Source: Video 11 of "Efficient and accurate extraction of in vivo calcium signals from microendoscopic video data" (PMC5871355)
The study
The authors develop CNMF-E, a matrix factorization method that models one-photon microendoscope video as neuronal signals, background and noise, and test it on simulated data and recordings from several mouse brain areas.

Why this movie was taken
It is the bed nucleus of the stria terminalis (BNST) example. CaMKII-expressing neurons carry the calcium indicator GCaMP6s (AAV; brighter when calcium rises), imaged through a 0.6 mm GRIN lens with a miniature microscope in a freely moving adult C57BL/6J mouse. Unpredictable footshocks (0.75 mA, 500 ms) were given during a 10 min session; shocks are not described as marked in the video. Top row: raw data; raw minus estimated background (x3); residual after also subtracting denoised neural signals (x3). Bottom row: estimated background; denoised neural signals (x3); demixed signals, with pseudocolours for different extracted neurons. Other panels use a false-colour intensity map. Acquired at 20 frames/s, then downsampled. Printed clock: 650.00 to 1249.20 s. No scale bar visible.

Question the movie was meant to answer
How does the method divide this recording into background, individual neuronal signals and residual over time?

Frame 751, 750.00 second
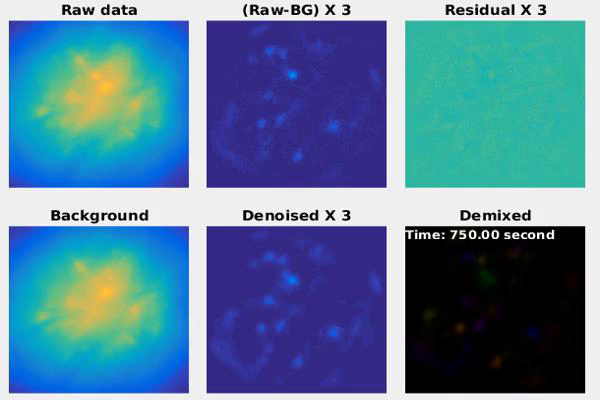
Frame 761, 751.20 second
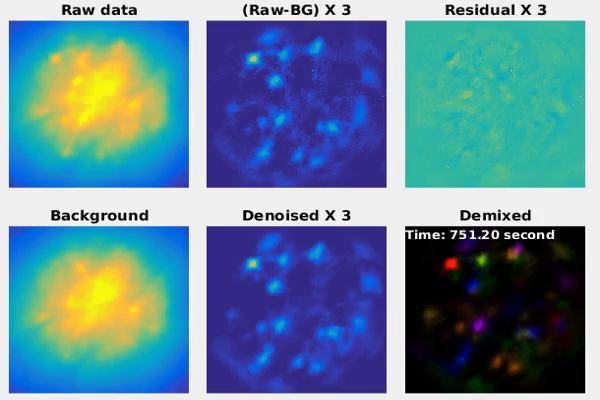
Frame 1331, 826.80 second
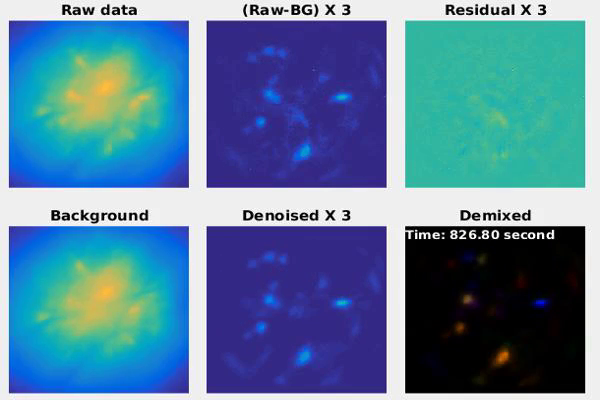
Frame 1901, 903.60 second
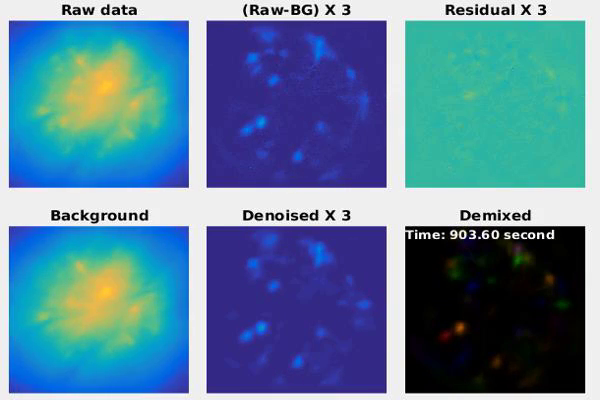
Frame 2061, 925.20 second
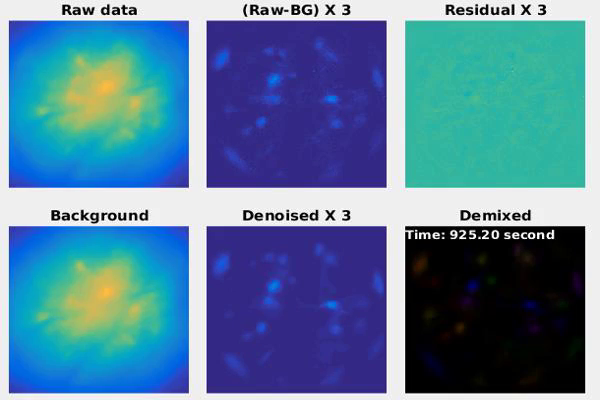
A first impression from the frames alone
Unmarked field-wide bursts fall on the 30 s shock grid and resemble shock responses. All eleven marks lie within about 1.5 s of a multiple of 30 s, but roughly half of the 30 s slots carry no mark. At three empty slots (751, 871, 900 s) the field goes from quiet to broad activity within about 1.2 s, and the active cells resemble those at marked shocks. At 751 s the pattern correlates about 0.8 with the 690 s response. Off-grid bursts (704, 878, 927, 1055 s) recruit other cells. If the marks are right, the BNST may replay a shock-like pattern when a possible shock is omitted, driven by an internal timer or by an apparatus cue such as a relay click or chamber noise. If they are wrong, the marks are misplaced. Empty slots at 660, 810 and 1080 s have no described broad response, so the effect is not obligatory.

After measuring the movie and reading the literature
Two or three footshock marks look misplaced
In one mouse recording, shock-like brain activity appears at three unmarked times and is missing at two marked times and atypical at a third, so the marks are more likely wrong than the brain is replaying missing shocks, although the shock log could not be checked.

The decisive test, comparing the marks with the shock log or deposited event list, could not be run. What follows is from one recording of one mouse.

The first reader saw bursts of BNST activity at unmarked times on the 30 s grid of the shock marks. They are real, at 3 of 9 empty slots. At 751, 871 and 900 s the field brightens within one sampled frame and over half of 40 cell-sized regions join in. Three of the five largest unmarked jumps fall just after a grid point, where about 0.15 would be expected, though the window was not chosen blind. The cells match too: a template from the six later shocks scores 0.51-0.65 at these times, against 0.63 at the marked 690 s shock, and none of 15 off-grid onset events passes 0.15. Two movies without shocks show no 30 s clustering.

The first reader did not report the mirror image. Marked 840 s is flat, and marked 930 s falls in the decay of an earlier burst. Across 90 analysis settings the unmarked trio is always among the 11 most responsive slots and those two never are. Marked 720 s is less clear: mostly one bright cell, with no pattern match, but among the top 11 in 44 settings. The tidy result, three marks exchanged for three, appears in 46 of 90.

The best explanation is that at least two, perhaps three, of eleven marks are wrong. The VI-60 schedule in the Methods explains the grid without omitted shocks. Figure 9 carries the same marks and shows the unmarked peaks; in panel D cell 5 responds in trials 1, 3 and 6-11 but not 2, 4 and 5.

Several measurements count against this reading. The template fails for the accepted 1200 s shock (0.11), and the accepted 780 s shock scores no better than silent 660 s (0.30 v 0.29). Cell 11 responds to 690, 960 and 1020 s but not clearly at 751 or 871 s. Cell 3 is active in trials 2 and 5. The burst before 930 s could hide a response.

Omission replay fits worse: it needs about one-second timing after very few shocks, whereas trained rats time 30 s broadly, and most other empty slots stay silent. A relay cue leaves the missing responses unexplained, and unlogged extra shocks need two faults.

How the marks came to be wrong is untested. If they are, two or three of 11 trials in Figure 9D are misaligned; whether that changes the CNMF-E versus PCA/ICA comparison was not tested. This is a likely annotation problem, with no new BNST physiology shown.

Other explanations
(a) Extra unlogged shocks with all marks correct, and 2-3 ineffective shocks. About 0.10. For: 930 follows a burst, 720 has a small rise. Against: two separate faults; 840 is flat from a quiet field.

(b) Apparatus cue at a scheduled but undelivered shock. About 0.06. For: onset within about 1.2 s of the grid, shock-like pattern. Against: 5 of 9 empty slots are silent and a sixth (990) does not match; failed marked shocks stay unexplained. Chamber sound was not recorded in what I could see.

(c) Internal timer or omission replay. About 0.02. Against: about 1 s precision after at most two marked shocks in the movie before 750 s; rats trained for more than 60 sessions on a 30 s interval show broad suppression peaking early, at 22.5 s.

(d) Spontaneous bursts landing on the grid. About 0.05. For: large spontaneous bursts exist (926, 704 s), and one off-grid frame recruits 0.70 of ROIs. Against: p 0.0002-0.001 for timing (window not blind) and no off-grid event matches the pattern.

(e) Movement or processing artefact. About 0.02. Background texture shift is at most 0.18 px at the trio, up to 0.28 px at marked shocks; raw panels show the glow.

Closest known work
Nearest opened: PMC5871355 (source). Same traces and shock lines; it does not note the mismatch. What is left as new is only the mismatch itself.

PMC7842953 (opened, searched by word): reuses the BNST recording for online extraction; no passage mentions footshock.

PMC8713515 (opened, passages): dorsal BNST calcium imaging with strong responses to tone-paired shock; no omitted uncued shock in the passages read.

PMC5227703 (opened, passages): timing of a 30 s tone-shock interval in rats; broad, early expectancy.

PMC8203647 (opened, passages): synchronized BNST CRF-cell responses to noxious heat, not shock timing.

PMC10849505, PMC12953763 (abstract openings only): omission responses in mouse sensory cortex.

Jennings et al. 2013, cited by the source, was not found.

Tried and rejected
Constant mark offset or clock stretch: rejected, later slots agree and early errors differ in sign. (A reuse paper lists 4500 frames at 10 Hz, a check, which does not fit a 600 s clock; unresolved, but event order is unaffected.) Replay at all empty slots: rejected, 3 of 9. The 989 and 1168 s events as grid responses: rejected, early and non-matching. Simple pre/post mean over empty slots: p = 0.002 (background), 0.02 (denoised), but the phase peak is broad at -2 to 0 s, so not relied on. Background step alone as a classifier: selects 720 and drops 1020. Clean three-for-three swap as a robust result: weakened, 46 of 90 settings. Frames between kept ones cannot be viewed, so latency is known to about 1 s.

